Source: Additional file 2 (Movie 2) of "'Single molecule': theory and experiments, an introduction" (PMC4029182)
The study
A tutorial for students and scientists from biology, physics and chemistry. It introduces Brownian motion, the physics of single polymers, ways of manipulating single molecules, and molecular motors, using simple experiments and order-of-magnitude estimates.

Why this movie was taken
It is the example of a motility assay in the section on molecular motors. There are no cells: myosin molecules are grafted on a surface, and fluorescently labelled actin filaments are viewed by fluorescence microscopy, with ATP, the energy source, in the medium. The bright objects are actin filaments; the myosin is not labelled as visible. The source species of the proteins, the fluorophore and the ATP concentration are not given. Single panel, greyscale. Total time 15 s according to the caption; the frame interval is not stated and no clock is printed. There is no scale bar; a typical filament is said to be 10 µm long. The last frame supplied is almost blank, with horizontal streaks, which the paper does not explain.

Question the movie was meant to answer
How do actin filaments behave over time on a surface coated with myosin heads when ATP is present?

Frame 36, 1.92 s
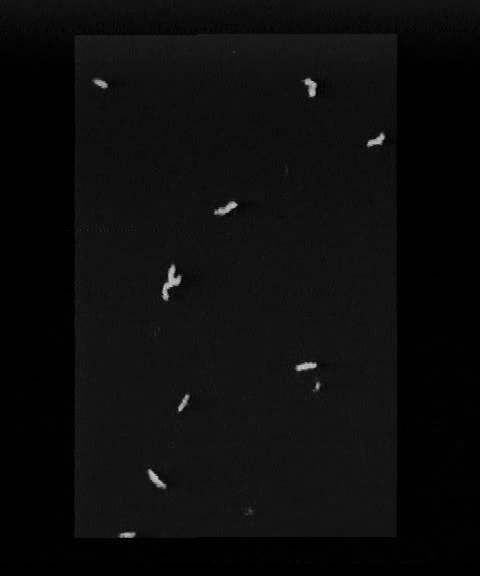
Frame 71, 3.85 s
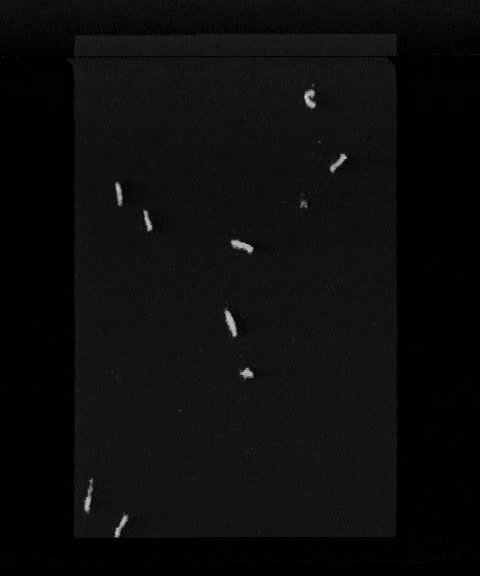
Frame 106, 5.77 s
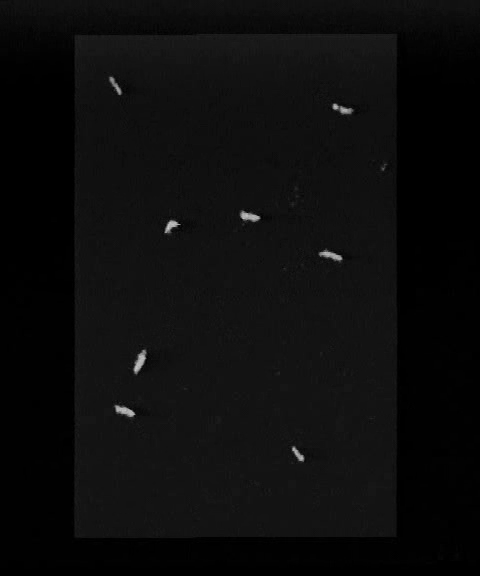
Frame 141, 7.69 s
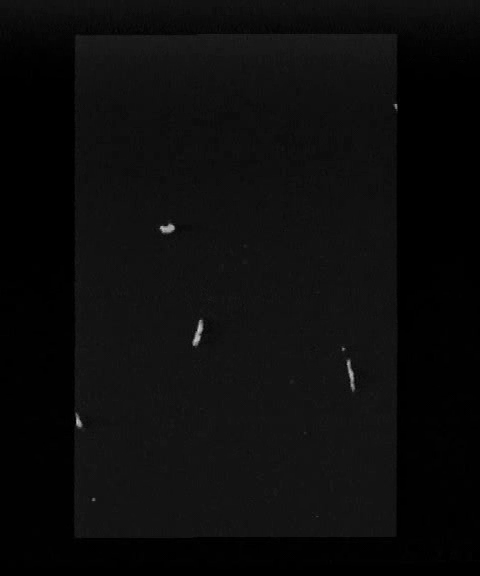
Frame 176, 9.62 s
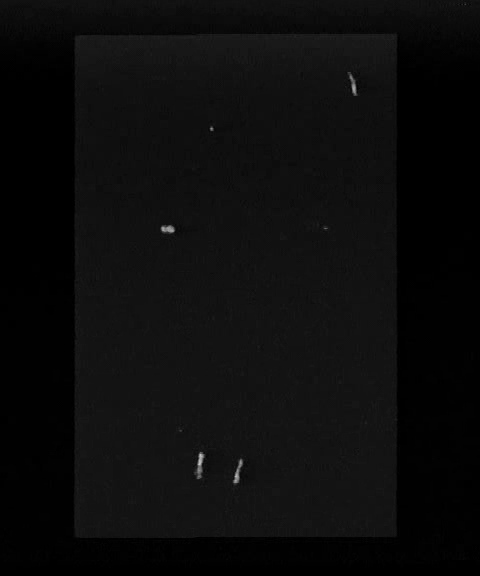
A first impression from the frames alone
The lost filament leaves a flickering, speckled residue near its vanishing point for about 2 s, as if tethered by one end and swinging out of focus. Seen: the rod glides steadily rightward until about 3.4 s, and by 3.85 s only a faint patch remains where its front stopped. A dim patch then stays within roughly a filament length of that point until about 6 s. It looks like a dot at 4.29 s, speckles at 4.67 s, a wide cloud at 5.11 s and faint speckles at 5.55-5.99 s. A small compact spot shows up nearby at 6.81 s and fades by 7.25 s. Bleaching or simple loss into solution should not leave a long-lived local patch that changes size. Inference: the filament was driven off the surface but stayed attached at one end or by a few heads, so most of it fluctuated above the focal plane. That would be a detached-but-tethered state between gliding and loss, which the notes do not track. Caveats: a separate small dim object was already wandering nearby before the loss and may be the source, and compression exaggerates dim speckle.

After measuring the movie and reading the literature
Gliding actin filament peels off, seemingly held briefly
One actin filament gliding on a myosin-coated surface disappears at a fixed spot and leaves a pinned bright dot with a faint haze beside it, as expected if it peeled off while one point stayed attached for a while, but its height and its tether were not imaged.

What cannot be tested comes first: the movie has no height information, and its background is clamped flat, so the proposed check that signal is conserved cannot work. Tethering and swinging are therefore inferred. The count is also small. Of five objects lost inside the field, the one full-length filament leaves a fixed dot; none of the four shorter ones does, although they also dim and speckle while moving. Speckle alone is no sign of a tether.

For the one filament, the residue is real. It is the filament marked by the arrow in the paper's Fig. 4. From frame 62 to 70 its front stops while its rear keeps arriving at 2.6 px/frame, close to its previous 3.1. It shortens to a dot without bending in the plane, measured against the curled filament as a positive case. For 13 frames the dot stays within about 0.2 um with a faint plume on one side. Then it gives way to a speckled cloud that drifts several micrometres and is nearly gone by about frame 135. Control discs are near zero.

The best reading is ordinary peeling: the leading end met no myosin or was lifted, the motors behind drove the filament out of focus, and one point, probably near the trailing end, was held for a while. A pinned leading tip remains possible. The small fragment nearby is visible together with the dot, so it is not the dot's source, but it may contribute to the later cloud and it fills the measuring disc before the loss.

Two corrections to the first reader: the tether is supported only for frames 70-82, since later drift fits loose wandering or rebinding better; and the clock is not real time. Fig. 4E against the movie gives about 0.56 s per frame, so the dot lasted about 8 s and the residue about 36 s (inferred).

The paper plots the patches in Fig. 4D without comment, and its text does not describe loss. The other movie is a bead. Loss of gliding actin when too few heads hold it is known, as is a tip leaving before it finds a motor in theory cited for kinesin. I found no openly licensed paper describing this brief held state, but I read passages only. What is left as new is one event of an expected kind, so interest is low.

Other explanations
1. Leading tip pinned and the rest lifts off (0.3): also leaves a dot where the front stopped. Against: motors pushing a pinned tip should bend the rod; minor-axis SD does not rise. A bend out of the plane would be missed. 2. The residue is the pre-existing fragment (0.05 for the dot): both visible at once. Not excluded for the cloud after 84. 3. Bleaching, severing or depolymerisation (0.07): loss moves in with the rear at near gliding speed and other rods stay bright; severing with a bound stub is not excluded. 4. Noise or compression artefact (under 0.03 for the patch): controls near zero; the grain of the speckle probably is an artefact. 5. After frame 84, free diffusion near the surface or brief rebinding (0.7 for that part): fits the drift and the four untethered short objects. 6. The second filament knocked it free: its body passes about 4 um from the dot at frames 81-84, when the dot goes; one coincidence, undecidable.

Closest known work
Nearest: PMC4995457 (opened, passages): actin on HMM; below a minimum number of motors filaments diffuse away from the surface, and at least one myosin must keep the filament anchored. Same: loss when too few heads hold. Left as new: only a fixed dot and haze of about 8 s before loss, in one filament. PMC6510761 (opened, passages): kinesin; cites Duke-Holy-Leibler theory, filament leaves before its tip finds another motor. Same cause proposed; different motor. PMC7948409 (opened, passages): short actin fragments detach from HMM surfaces; fits the four short losses here; differs by gelsolin severing. PMC12056559 (opened, passages): simulated filament pinned at one end, in plane. PMC6494787 and PMC5805308 (opened, passages): dead heads and vertical force; no tethered loss in the passages returned.

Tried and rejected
Signal conservation: uninterpretable, background clamped. Residue is the old fragment: rejected for the dot only. Noise: rejected by control discs. Free diffusion from the start: rejected for frames 70-82 by the fixed dot. In-plane buckling: not found, with the curled filament as a positive case. Continuous tether to frame 133: not supported, positions drift left and down. Tethered residue as the general fate of lost filaments: rejected, 1 of 5. Nominal clock: rejected, since it gives 14 um/s against 1.4 um/s from Fig. 4E and about 1 um/s in the text. Equal x and y scale: rejected; against Fig. 4C the frames are squeezed about 1.6x horizontally (0.30 um/px in x, 0.19 in y).

